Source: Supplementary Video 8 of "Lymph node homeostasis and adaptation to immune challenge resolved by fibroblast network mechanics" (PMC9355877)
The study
The authors study the mechanics of mouse lymph nodes and of their fibroblastic reticular cells (FRCs), the fibroblasts that form a network through the node. They ask how the membrane protein podoplanin and its binding partner CLEC-2 affect FRC mechanics.

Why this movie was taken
It illustrates the optical tweezer method used to measure effective membrane tension in cultured FRCs. A 1.9 µm latex bead coated with concanavalin A, which can bind the cell membrane, is held by a 1,064 nm laser trap and used to probe the cell surface; bead position gives the trap force. The microscope has a motorised stage. Single brightfield panel, no fluorescent marker, 37 °C. The red circles are an overlay; the matching figure uses red circles for bead displacement, and here they probably mark the trap position (not stated). The cells are probably the immortalised mouse FRC line; genotype and CLEC-2 treatment are not stated. Bead position was recorded every 90 ms, but no clock is printed and playback speed is not given. Scale bar 10 µm.

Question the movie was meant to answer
How do the trapped bead and the cell surface behave when the tweezers are used to probe the membrane?

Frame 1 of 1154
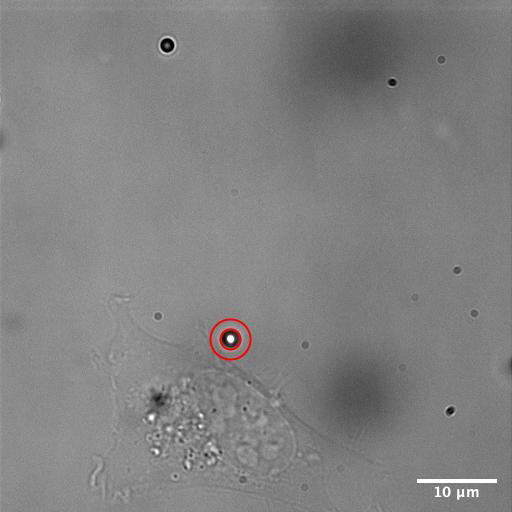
The cell is a spread fibroblast, probably from the FRC line, and its surface is a lipid bilayer pinned to an actomyosin cortex by linkers such as ERM proteins. From other work, podoplanin's cytoplasmic tail binds ERM proteins and promotes contractility, and CLEC-2 binding alters that coupling, so the membrane's mechanical state may change with it. Concanavalin A on the bead binds mannose-rich glycans on surface glycoproteins. If the bead touches the cell and is then drawn away, it can pull out a thin membrane tube. The tube's pull on the bead depends on bilayer bending stiffness and on effective tension, which combines in-plane tension with membrane-cortex attachment.

At this moment the cell seems unloaded. The bead sits inside the circles, a few micrometres beyond the cell margin next to the nucleus, with no visible tube between them, although a tether could be too thin to resolve in brightfield. Contact with a very thin, faint fringe of the cell cannot be excluded. The cell looks adherent and intact: its oval nucleus contains prominent rounded bodies, probably nucleoli, refractile vesicles or lipid droplets cluster beside it, and thin lamella extends to a ragged edge with small protrusions or retraction fibres.

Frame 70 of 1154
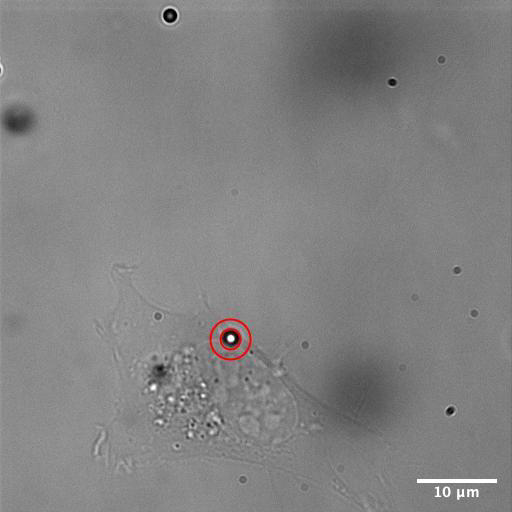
The cell surface has been brought up to the bead, and it seems to push on it, so concanavalin A now has a chance to bind its glycoproteins. The cell has not crawled there: nucleus, vesicle cluster, ragged margin and a separate bead outside the cell all shift together by roughly 3.7 µm, as expected when the stage carries the coverslip past a fixed trap. The approach comes in two main steps over about the first two-thirds of the interval, then the cell is held still, probably to let lectin bonds form.

The bead now overlaps the cell margin at the near end of the nucleus. It stayed centred during the first, larger step, so drag from the moving medium does not visibly displace it. As the second step ends, it jumps about 0.07 µm away from the cell, then drifts about halfway back while the stage is parked. A cortex that is indented slightly and then yields would do this, although the cell edge entering the bead's image could mimic so small a shift. The margin shows no clear indentation, bleb or retraction. Contact does not prove adhesion; only pulling the cell away will test that.

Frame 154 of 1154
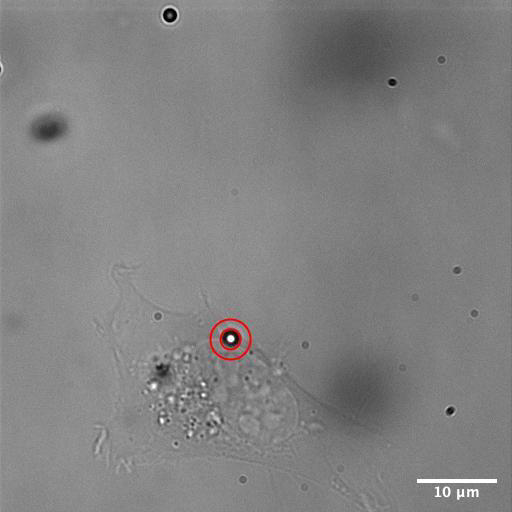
The cell and bead stay in contact under almost no load, which gives concanavalin A time to gather bonds to surface glycoproteins. The nucleus, ragged margin and fine protrusions keep their positions relative to the bead, so the stage is parked and the cell is not migrating or contracting measurably. The remaining push on the bead, about 0.03 µm at the start, fades early in the interval and the bead settles at the trap centre. A cortex flowing or rearranging under a small indentation would relax this way, though the shift is near the resolution limit. The membrane has not wrapped the bead, blebbed or pulled back around it.

Inside the cell, the vesicles beside the nucleus rearrange slightly: a dark body shifts by a few tenths of a micrometre while the nucleus stays put. This probably reflects motor-driven transport or cytoplasmic jostling in a living cell, and nothing ties it to the bead. Bond formation itself is invisible here, so adhesion is still unproven.

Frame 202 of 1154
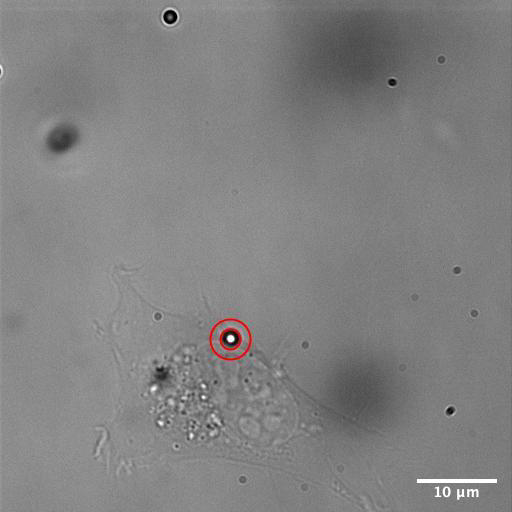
The cell and bead remain in quiet contact for most of this interval, so lectin bonds could still be accumulating before any load tests them. The bead stays centred in the circles until the end, and the margin beside it does not pucker, bleb or draw out a tube.

In roughly the last ten frames the nucleus, the fine margin protrusion beside the bead and a separate bead outside the cell move together by about 0.3 µm, in the direction that carries the cell away from the trap. This is abrupt after a long still period, so it is probably the first step of stage withdrawal rather than drift or contraction. The trapped bead has shifted by only a few hundredths of a micrometre, so the contact patch gives way or is slack over this first distance.

Within the perinuclear cluster, the dark body and neighbouring vesicles shift a few tenths of a micrometre, consistent with continuing cytoplasmic traffic. A blurred body outside the cell drifts about 2 µm and turns, probably floating debris or a loose cell in the medium. It has no visible effect on the bead or membrane.

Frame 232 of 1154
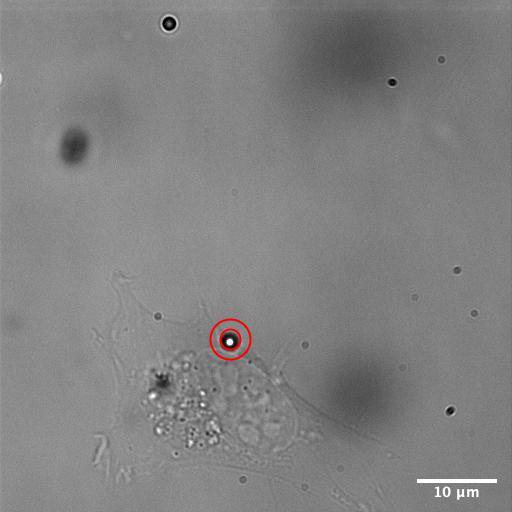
The cell surface is now pulling on the bead, the first good evidence that concanavalin A has bound it. The nucleus, vesicle cluster, ragged margin and a separate bead outside the cell shift together by roughly 0.8–1 µm away from the trap, so the stage is withdrawing the cell; it is not contracting. The small shift in the last note was therefore probably the start of this withdrawal.

The trapped bead follows only part of the way, ending about 0.3–0.4 µm off centre toward the cell, most clearly late in the interval. Viscous drag could pull it in the same direction, but would probably be minor at this slow pace.

The cell has moved farther than the bead, so the bonded patch has probably stretched or lifted by about half a micrometre. Membrane still pinned to the cortex would resist like a spring, and in other cells this force often peaks before a tube forms. No tube or puckered margin is resolved yet, so tether formation remains unproven.

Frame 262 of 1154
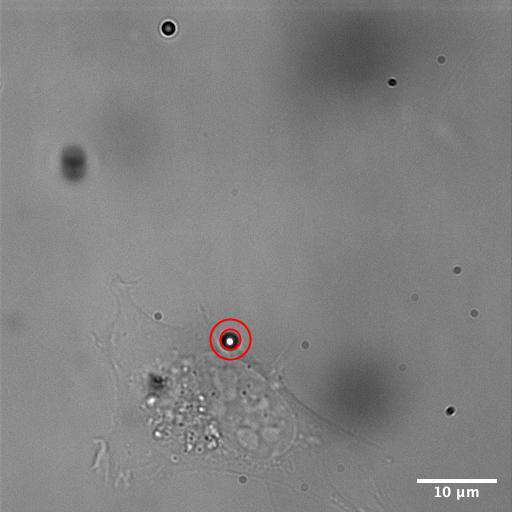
The pull on the bead peaks and then drops sharply, which probably marks membrane peeling from the cortex beneath the bead. The stage carries the cell another 0.5–0.6 µm from the trap, mostly in the first ten frames, and then parks. The bead follows at first and reaches about 0.6 µm off centre toward the cell. With the cell almost stopped, it snaps back by about 0.15 µm from one sampled frame to the next, then eases to about 0.37 µm. A purely elastic link would have held its peak while the cell stayed withdrawn.

In 3T3 fibroblasts and neurons, a tether pull gives the same sequence, and the peak is attributed to local detachment of membrane from cortex [PMC9887938]. ERM-type linkers releasing, with lipid then flowing into a short tube, would fit here. Some lectin bonds breaking at once could look similar. The bead has not recentred although the cell is at rest, so a loaded link persists. No tube is resolved against the thin margin.

The dark body in the perinuclear cluster moves roughly half a micrometre relative to the cell, away from the nucleus, consistent with organelle transport unrelated to the pull.

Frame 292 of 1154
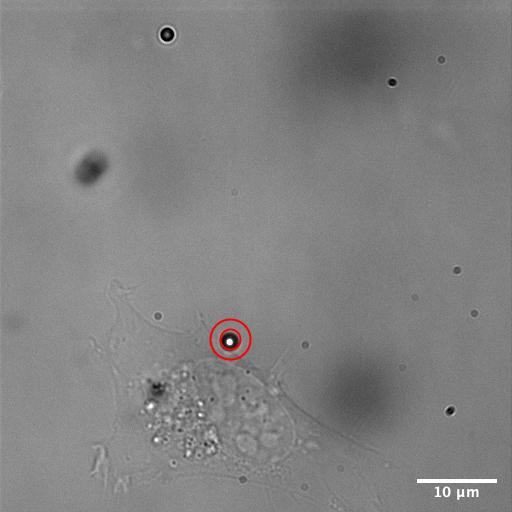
The link between cell and bead is lengthening under a load that stays below its earlier peak. The stage holds the cell still for about the first third of the interval, and the bead eases a little farther back, to about 0.35 µm off centre toward the cell. The stage then carries the cell another 0.7 µm from the trap, with nucleus, vesicles, margin and a separate bead all shifting together, and the bead rises to about 0.45 µm and levels off there.

With roughly 2.4 µm of withdrawal since contact, a simple spring-like membrane patch should have pulled the bead past its earlier 0.6 µm. The lower, levelling offset fits a short tether fed by lipid flowing from the surrounding membrane once the local membrane-cortex bonds have given way. The fall at rest and rise on pulling suggest that part of the load is viscous. However, no tube is resolved, and the bead may still overlie thin lamella, so sliding along the surface remains possible.

The dark perinuclear body now moves with the cell to within a few tenths of a micrometre.

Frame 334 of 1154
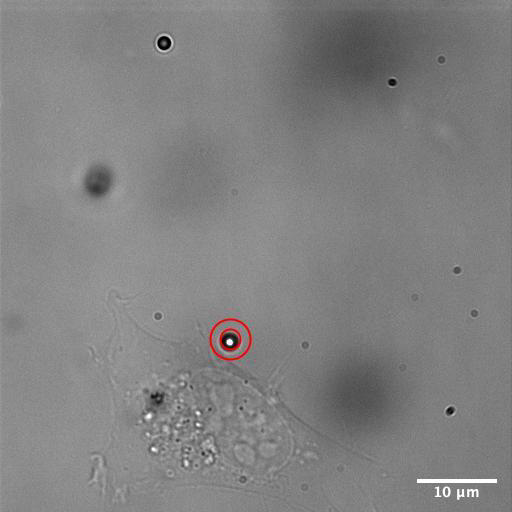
The cell is being drawn farther from the trap while its pull on the bead rises only slightly, so the link between them must be lengthening at a nearly constant force. The nucleus, vesicle cluster, ragged margin and a separate bead outside the cell all move away together by about 1.2–1.3 µm at a fairly steady pace, which is stage motion again. The trapped bead goes from about 0.45 to 0.48 µm off centre toward the cell.

Withdrawal since contact now exceeds 3.5 µm, close to the distance of the original approach, and a clear gap has opened between the bead and the nuclear end of the cell. This makes a simple elastic patch unlikely. A tether drawing lipid from the membrane reservoir would fit, with its force set by bending stiffness, effective tension and the resistance to lipid flow. A broken link fits poorly, because the bead sat at the trap centre when the cell was moving during the original approach. No tube is resolved, and how the bead behaves when motion stops would separate viscous from static load.

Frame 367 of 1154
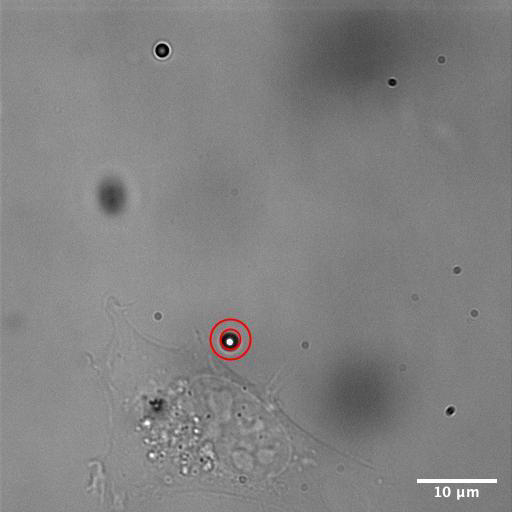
The link between cell and bead relaxes when pulling stops but keeps a clear load, as a membrane tether should. The stage carries the cell another 0.7–0.8 µm from the trap in the first half of the interval, then parks. The bead reaches about 0.51 µm off centre toward the cell during the motion and eases to about 0.44 µm once the cell is still. Fluid drag cannot explain the load that remains at rest, and a free bead showed no visible drag during the approach.

With withdrawal since contact now at roughly 4.4 µm, a tether is the better fit. While it lengthens, lipid must flow in past cortex-anchored proteins, which adds viscous resistance. In neutrophil tethers, force likewise rises with elongation rate [PMC8230032]. At rest, bending stiffness and effective tension, including membrane-cortex attachment, keep it pulling. Still, no tube is resolved and the margin facing the bead does not visibly pucker, so only a recoil on release would settle it.

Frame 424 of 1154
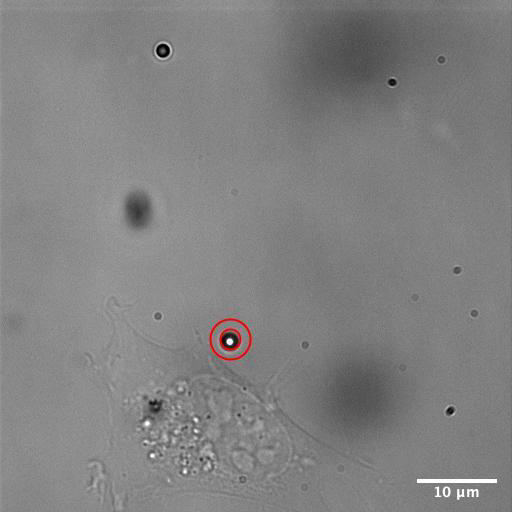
The tether that probably links cell and bead is held at constant length, and its pull slowly relaxes toward a static level. The stage is parked: the nucleus, ragged margin and separate attached bead keep their places, while the trapped bead eases from about 0.44 to 0.38–0.41 µm off centre toward the cell. With no change in cell position, the load must be falling within the link itself. In 3T3 fibroblasts and neurons, the force after a pull settles to a steady-state value thought to reflect in-plane and cortical tension coupled by membrane-cortex attachment [PMC9887938]. Lipid redistributing along the tube and across the nearby cortex would produce such a decay. The change is small, but it follows the end of the pull smoothly, which a fixed mismatch of the overlay would not do.

The cell remains active. The dark perinuclear body shifts by a few tenths of a micrometre, consistent with renewed organelle transport. The fine fibre at the margin beside the nucleus, on the side away from the vesicle cluster, can be followed more clearly, but its length does not measurably change.

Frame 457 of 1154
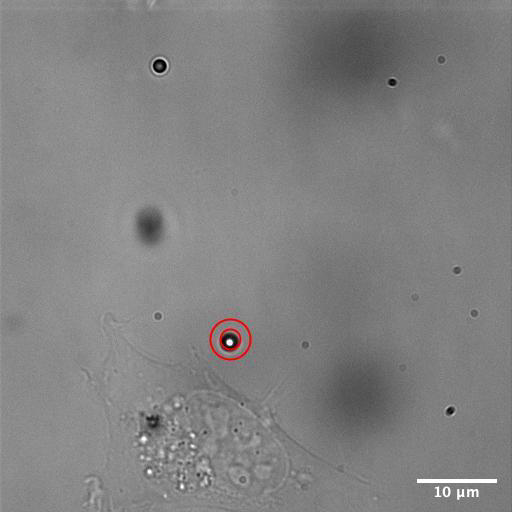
The cell's surface membrane is being drawn into a longer tether, and its pull rises by about a quarter while it lengthens. After the hold, the stage carries the cell another 1.9 µm or so from the trap: nucleus, vesicle cluster, ragged margin and the separate attached bead all shift together. Total withdrawal is now roughly 6 µm, and the trapped bead moves from about 0.40 to 0.51 µm off centre toward the cell.

A spring-like patch would have pulled the bead much farther. A tether fed by lipid from folds or the surrounding membrane would not, and lipid flowing past cortex-anchored proteins adds a modest viscous force during the pull. The rise starts with the stage motion, so it reports a response of the link rather than drift of the trap. A detached bead fits poorly, because it would stay put while the cell moves away. No tube or puckered margin is visible, so the tether itself remains inferred.

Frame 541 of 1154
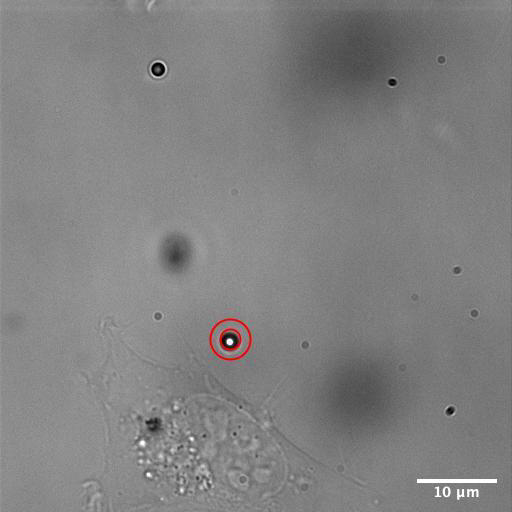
The tether is again held at nearly constant length, and its pull relaxes as it did in the previous hold. The stage carries the cell only about 0.4 µm farther, almost all of it early, then parks: nucleus, vesicle cluster, margin and attached bead shift together and stop. The trapped bead peaks at about 0.52 µm off centre toward the cell and eases to about 0.43 µm. Viscous load from lipid flowing past cortex-anchored proteins would dissipate like this, leaving the static part set by bending stiffness and effective tension. That level is slightly above the last hold, although the tether is now about 2 µm longer, so the membrane supplied the extra length at little cost in tension.

The cell edge shows little response. The fine fibre beside the nucleus looks more distinct but is no longer than before, so it is probably better focused. The thin lamella facing the bead shows small shifting folds, but none draws out toward the bead.

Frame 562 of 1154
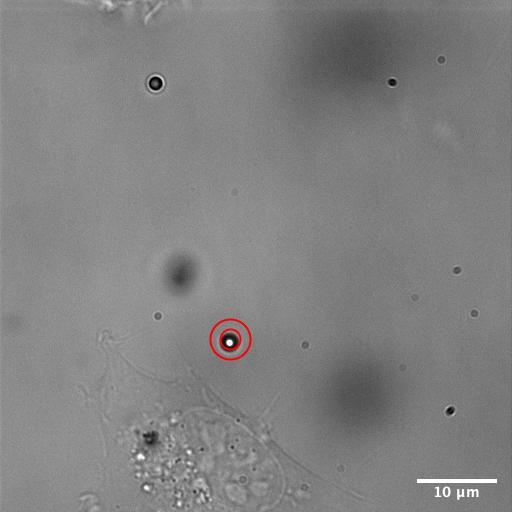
The cell's surface membrane is being drawn out again after the hold, and the tether's pull on the bead climbs with it. The stage carries the cell another 2 µm from the trap, slowly at first and clearly faster in the second half: nucleus, vesicle cluster, fine protrusion, ragged margin and the separate attached bead shift together. Total withdrawal is now close to 9 µm, while the trapped bead goes from about 0.43 to 0.56 µm off centre toward the cell.

The rise of roughly 0.1 µm repeats what happened in the last pull, and it suits lipid flowing from membrane folds past cortex-bound proteins. Fluid drag is an unlikely source, because the free bead was not visibly displaced when the stage moved at least as fast during the approach. No tube or puckering is resolved, and the lamella keeps its shape, so the pull does not visibly deform the cell edge.

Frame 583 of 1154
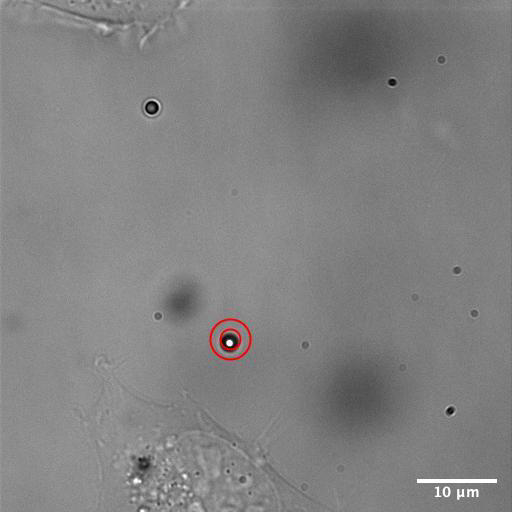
The tether is lengthening faster than in the previous step while its pull stays almost level. The stage carries the cell another 2.7 µm or so, bringing total withdrawal to roughly 11.5 µm. The trapped bead holds at about 0.57–0.59 µm off centre toward the cell, near the height of its first peak.

A level force during steady lengthening is what a tube does when inflow of lipid keeps up with the pull: the viscous part is set by speed rather than length, and membrane folds and the surrounding surface buffer tension. The bead's offset is now more than half its radius, where a trap's restoring force typically stops growing in proportion, so offset may under-report force. No tube or puckered margin is resolved.

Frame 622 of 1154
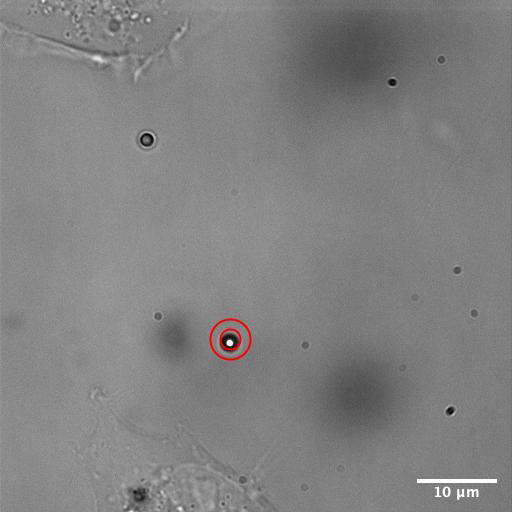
The tether is now at its longest so far, and its pull begins to ease as the pulling slows. The stage carries the cell another 4 µm from the trap, steadily and then more slowly at the end. Margin, perinuclear vesicles, attached bead and a neighbouring cell all shift together, bringing total withdrawal to roughly 15.6 µm. The trapped bead reaches about 0.61 µm off centre toward the cell and falls to about 0.55 µm as the motion fades, so part of the load again depends on pulling speed.

A tube this long would use little membrane: at a radius of about 50 nm, as measured in other cells [PMC3701085], about 5 µm² against a surface probably measuring thousands. Folds and the surrounding bilayer could supply that with little rise in tension. Such a tube would also be hard to see in brightfield, so its absence is weak evidence of detachment.

The margin looks fainter, probably from a focus shift rather than lamella thinning.

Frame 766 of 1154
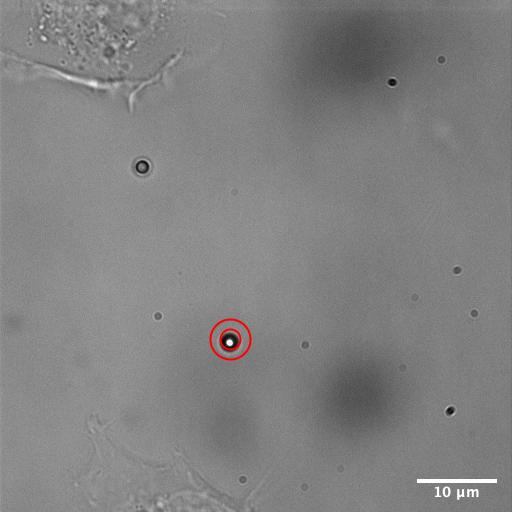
The tether relaxes at its longest static length and is then drawn out again, with a matching fall and rise in pull. For about three-quarters of the interval the cell and the separate attached bead barely move, and the trapped bead eases from about 0.55 to 0.48–0.50 µm off centre toward the cell. The stage then carries the cell and its neighbour about 3.3 µm farther in one quick pull, which lifts the offset to about 0.59 µm, and stops before the end, when the offset is already falling toward 0.53 µm. Total withdrawal reaches roughly 19 µm.

The repeated relaxation supports lipid flow past cortex-anchored proteins as the speed-dependent part of the load. The relaxed level is higher than in the previous hold, so static tension may be creeping up as the reservoir is drawn on; slow drift of the trap centre could add to this. Still, no tube or recoil is visible.

A defocused floating body drifts past the bead without displacing it, suggesting that it lies at another height and that medium flow is weak.

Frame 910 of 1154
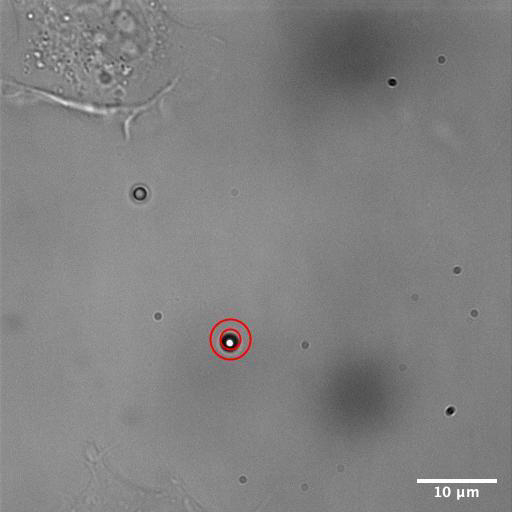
The cell surface keeps supplying tube, and the tether again relaxes at rest and stiffens when pulled. For nearly three-quarters of the interval the probed cell is parked, and the bead eases from about 0.53 to 0.50 µm off centre toward it. The stage then carries it, the neighbouring cell and the attached bead about 3.5 µm farther along the pull, and the offset rises to about 0.57 µm. Total withdrawal reaches roughly 22.5 µm. In other cells, exhausting the reservoir makes tether force climb steeply; no such climb appears, and the pulling load is no higher than in earlier pulls. The relaxed level is close to that of the previous hold, so most of the added length came with little extra static tension. The tube itself is still unresolved.

The neighbouring cell, now more fully in view, has a smooth concave edge, probably a contractile actin arc spanning adhesions. Its short spike keeps its shape, so the stage motion does not visibly disturb its attachment.

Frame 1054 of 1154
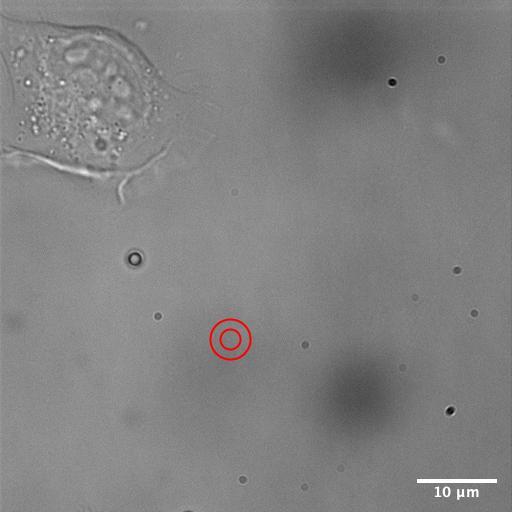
The bead has left the trap and recoiled toward the probed cell, the clearest evidence that a membrane tether linked them. The stage withdraws the cell about 2.5 µm, during which the offset reaches 0.58 µm, and then holds while it eases to about 0.53 µm. The stage next pulls the cell another 5.3 µm or so, faster than in any earlier pull. The offset climbs to about 0.62 µm, its highest level, and near frame 1012, at about 27 µm of withdrawal, the bead escapes.

It then covers about 8 µm within a few frames and slows smoothly, still in view about 22 µm from the trap when nearly out of frame. It travels close to the line along which it had been displaced. The stage finishes at about 30 µm, so carriage explains only a few micrometres of this. A stretched tube retracting its lipid into the plasma membrane fits well, with the slowing reflecting falling tether force. The bead is still roughly 8 µm short of where contact was made.

Escape at peak offset during the fastest pull suggests that tether force exceeded the trap's hold, but a laser switched off at that moment is not excluded. The modest rise beforehand does not require an exhausted reservoir.

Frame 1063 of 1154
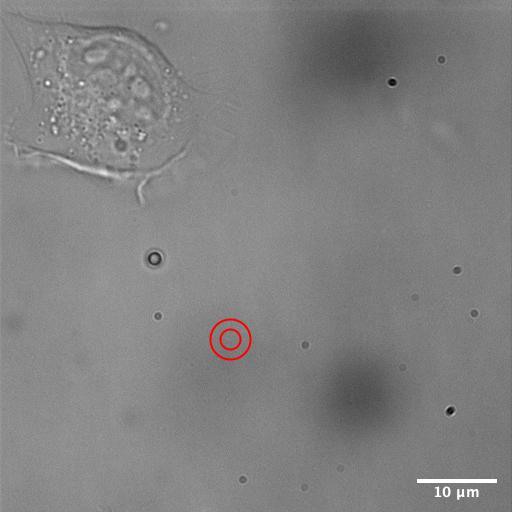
The bead has finished its visible recoil and is no longer in the trap, so the membrane is no longer under measurement. At the start only a sliver of the bead remained at the edge of view on the probed cell's side; it disappears almost at once while the stage is still nearly parked. This fits the last slow stretch of a tether drawing its lipid back into the cell, although the final contact with the surface lies out of sight. The bead does not return to the circles.

Late in the interval the neighbouring cell and the attached bead beside it jump together by about 2.5 µm, sideways to the direction of the pull. That is stage movement, probably the operator repositioning. The neighbouring cell's concave edge, spike and perinuclear vesicles keep their arrangement, so its adhesions and cortex show no visible response. Nothing here separates laser shut-off from escape under load.

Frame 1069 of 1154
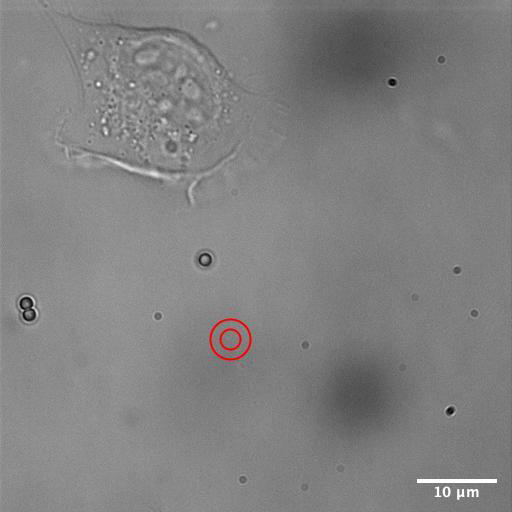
The stage is carrying the cells sideways, across the direction of the pull, and no membrane is visibly under load because the trap holds no bead. The neighbouring cell and the attached bead beside it travel about 6.3 µm together, fast at first and then slowing to a stop, continuing the sideways jump of the last interval. Their position along the pull axis does not change, so the withdrawal has not been reversed and the probed cell stays out of view. The neighbour's nucleoli, perinuclear vesicles, concave edge and spike keep their arrangement, so this is not crawling, and its adhesions and cortex withstand the ride without visible retraction.

A touching pair of beads comes into view from the side and moves with the stage, so it is attached to the coverslip or to thin lamella rather than floating. Neither is likely to be the recoiled probe: the pair lies almost 40 µm from where the probe left view, well off the line of recoil. A bead at this same place relative to the attached bead already showed at the edge of view while the probe was still in the trap.

